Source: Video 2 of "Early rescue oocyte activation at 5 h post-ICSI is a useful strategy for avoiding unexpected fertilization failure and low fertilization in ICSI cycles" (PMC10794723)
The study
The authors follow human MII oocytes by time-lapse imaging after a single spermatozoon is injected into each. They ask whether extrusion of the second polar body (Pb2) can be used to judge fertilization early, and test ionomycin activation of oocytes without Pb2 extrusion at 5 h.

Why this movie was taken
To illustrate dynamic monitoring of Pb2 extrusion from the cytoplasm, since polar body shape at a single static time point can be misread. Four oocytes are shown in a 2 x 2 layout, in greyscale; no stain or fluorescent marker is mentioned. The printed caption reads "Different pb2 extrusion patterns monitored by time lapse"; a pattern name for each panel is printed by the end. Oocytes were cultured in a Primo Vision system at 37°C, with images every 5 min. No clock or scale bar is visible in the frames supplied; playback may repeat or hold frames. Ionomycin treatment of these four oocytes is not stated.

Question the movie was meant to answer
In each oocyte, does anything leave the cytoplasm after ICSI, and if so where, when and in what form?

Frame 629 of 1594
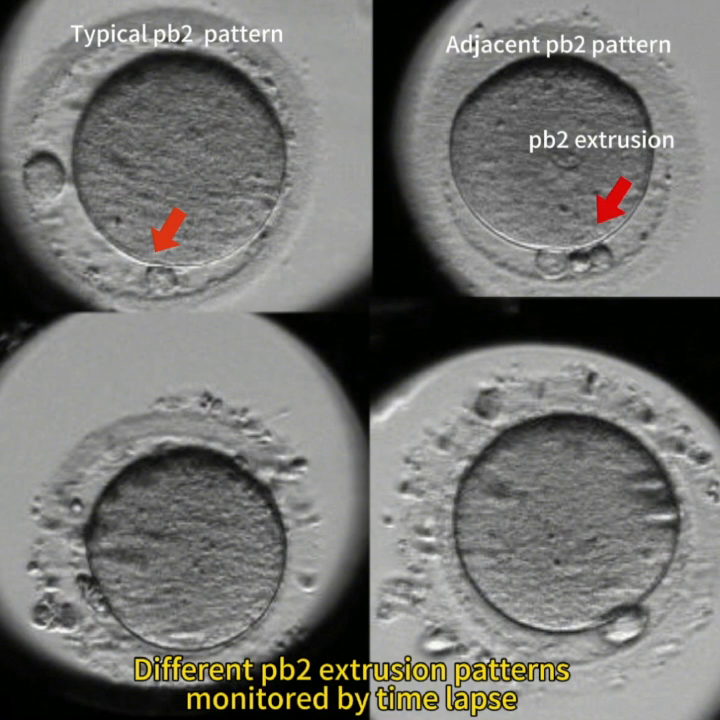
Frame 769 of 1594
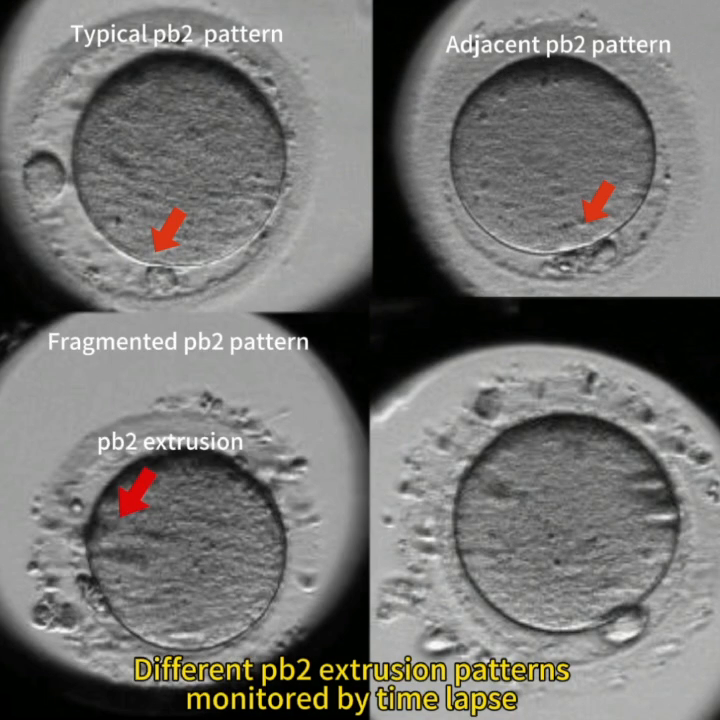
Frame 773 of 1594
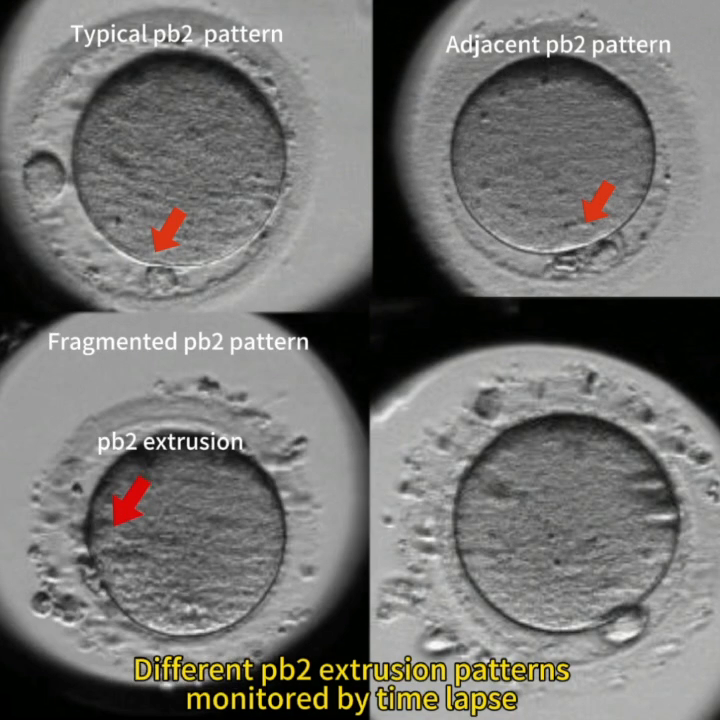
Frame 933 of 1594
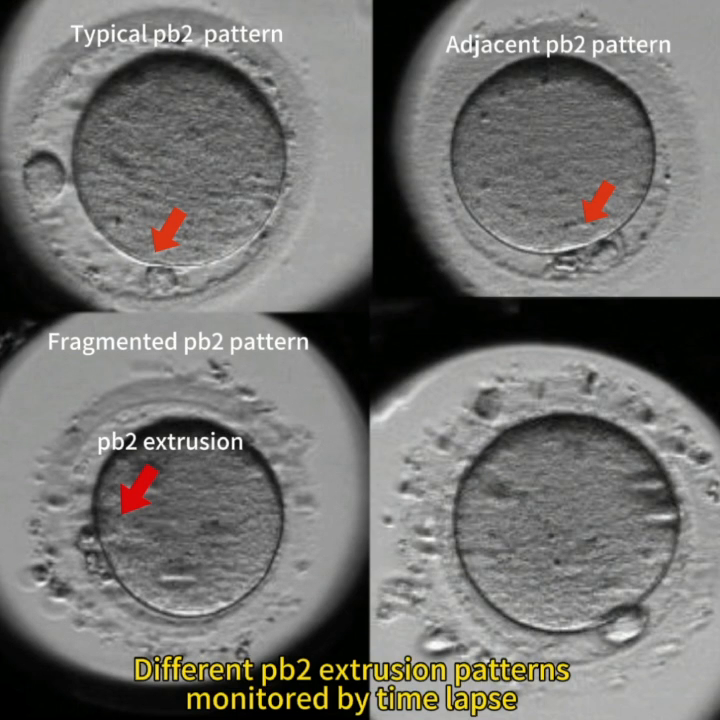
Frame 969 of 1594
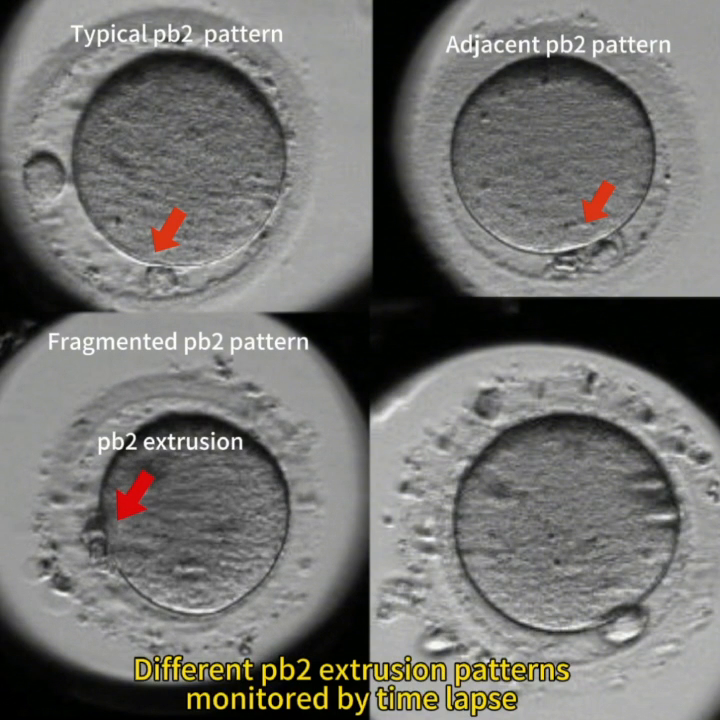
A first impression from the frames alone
Two possible routes to a fragmented Pb2: breakage after intact extrusion, or release as small lobes. Seen: the upper-right egg forms one pale rounded Pb2, which later splits and collapses into small pieces while pronuclear areas are present (about 683-769). The lower-left egg never shows a single sphere: its cortex becomes angular with a straight facet by 865, then irregular lobes lie at that corner (910-973). Inference: the first may be degeneration or blebbing of a finished body, the second an unstable cortex or ring during extrusion. A late image would class both as fragmented although the underlying event could differ. The lower-left reading is less certain because older lobes were present from the start.

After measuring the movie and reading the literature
One polar body breaks late; other unclear
In one of six injected human eggs filmed, the second polar body clearly came out whole, stayed round and only later broke up, while release in small pieces was not established in any of the six because the one candidate already carried old debris at that spot.

When a human egg is fertilized it discards a small cell, the second polar body (Pb2). The first reader proposed two ways to a fragmented Pb2: an intact body that later breaks, or release in small lobes. Neither cause can be tested here: there is no stain, focal stack or clock. Of six eggs in the two movies, one clearly shows the first way and none establishes the second.

In the upper-right egg new material appears at frames 466-469, becomes one pale round body, and keeps its form. Match to that body is about 0.3 before extrusion, 0.89-0.97 at 556-628 and 0.51 by 652. It flattens, becomes two lobes at 658-676, and is debris by about 700-745. A zona control patch stays at 0.93-0.98 through 646-742, so this is not defocus. However, the score also falls for two Pb2s that do not break into debris (upper left 0.51, lower right about 0.5), so break-up rests on the images. Two pronuclei are visible as it starts and vanish between 745 and 748, earlier than the reader stated. In the other movie the conventional egg shows a coherent bulge that later disintegrates. Degeneration is inferred.

The lower-left egg does not settle the second way. A granular cluster already lies on that cortex when live playback begins. It lengthens from about 847, shows one smooth edge at 883-928, then separates into lobes. A roundish body is sharp only at 1024-1033, after the lobes, and nothing like it matches earlier. So I found no intact Pb2 before the lobes, and equally no lobes free of old debris. Position or focus jumps at 772 and 973. The facet was not recovered, by an unreliable measurement. Irregular outlines at emergence are not decisive: the 'Typical' egg is irregular at 52-160 and round at 202, and the ionomycin-rescued egg shows a single bulge at 244-247 before a lobed outline at 250-268, then leaves profile.

The source paper already warns that fragmented, adjacent and pseudo polar bodies mislead at one time point, and suggests abnormal extrusion or missed fragments for its eight exceptions. Its three figures show no real polar bodies. A time-lapse study of 282 ICSI zygotes defines a class in which Pb2 gradually fragments, covering the solid half. Fragmented forms at extrusion and the confusion from fragmented polar bodies are also in print.

What is left is an untested division: whether some Pb2s are never whole. It needs eggs with an intact first polar body, several focal planes and shorter intervals. Interest is low.

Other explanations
(a) Lower-left Pb2 released as several small lobes (first reader). For: irregular lobes 928-970, the authors' label, and no round body found before them. Against: lobes already present before extrusion; position/focus jumps at 772 and 973; 0 of the other 5 eggs shows it. About 20%.
(b) Lower-left Pb2 emerged whole and broke quickly. For: smooth-edged stage 883-928; in the Video_1 EROA egg a rounded bulge is visible only at 244-247 before an irregular outline at 250, so such a stage can be short. Against: no isolated outline seen. About 20%.
(c) All lower-left lobes are rearranged Pb1 debris, Pb2 out of plane. For: single focal plane. Against: the cluster gets longer, a pronucleus-like area appears from about 1006, the authors' arrow points there. About 5%. Template matching could not decide: the early cluster (811) stops matching by 844 (0.57) and so cannot be followed.
(d) 'Unstable cortex or ring' as cause: untested, no actin, spindle or membrane signal, and the facet measurement failed. The 'Typical' egg also looks irregular at 52-160 before a round body at 202, so an irregular outline early does not by itself mean failed extrusion.
(e) Upper-right break-up is focus or overlap only. Against: zona control patch 0.93-0.98 at 646-742. The control falls to 0.81 at 754, so detail after that is less secure.

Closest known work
Nearest: PMC11989818 (opened): time-lapse of Pb2 in 282 human ICSI zygotes from extrusion to first cleavage, with a defined 'fragmenting' class in which Pb2 gradually breaks into fragments; also amoeboid, shrinking, ruffling, static. Among 83 biopsied embryos none with fragmenting or ruffling Pb2 was euploid. Same: gradual breakage of Pb2 before first cleavage, as in the upper-right egg; the flattening lower-right body also resembles its non-static classes. Differs: in the parts read it does not separate bodies never seen whole. What is left as new: only that unproven division.
PMC9530936 (opened by keyword): spherical, fragmented and irregular polar bodies scored at the time of Pb2 extrusion against ploidy; no association. Same: fragmented form recorded at extrusion. Differs: no route and no later follow-up in the passages read.
PMC8967308 (opened by keyword): fragmented polar bodies make the count ambiguous; the spindle is used to decide. This is the lower-left difficulty.
PMC3179692 (opened by keyword): mouse Pb2 extrusion by cap protrusion and a first unilateral furrow. No fragmentation route in the passages read.

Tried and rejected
Circle-tracked texture kymograph for all four eggs: failed (fits reached panel edges; picked up text, arrows, zona) and did not find the known upper-right onset, so not used. Oolemma trace for the facet: follows the cluster in places; not used. First upper-right close-up had wrong coordinates, redone in a check. Template score as a specific break-up detector: rejected, since it also falls for two bodies that do not break into debris. Roundish lower-left body as evidence of a whole Pb2: weakened, too brief and too late. Earlier statement that the lobed form does not recur was made before the EROA egg was examined; that egg is irregular at 250-268, but after a single bulge at 244-247. Conversion to hours: no clock. Searches cover titles and abstracts of open papers only.

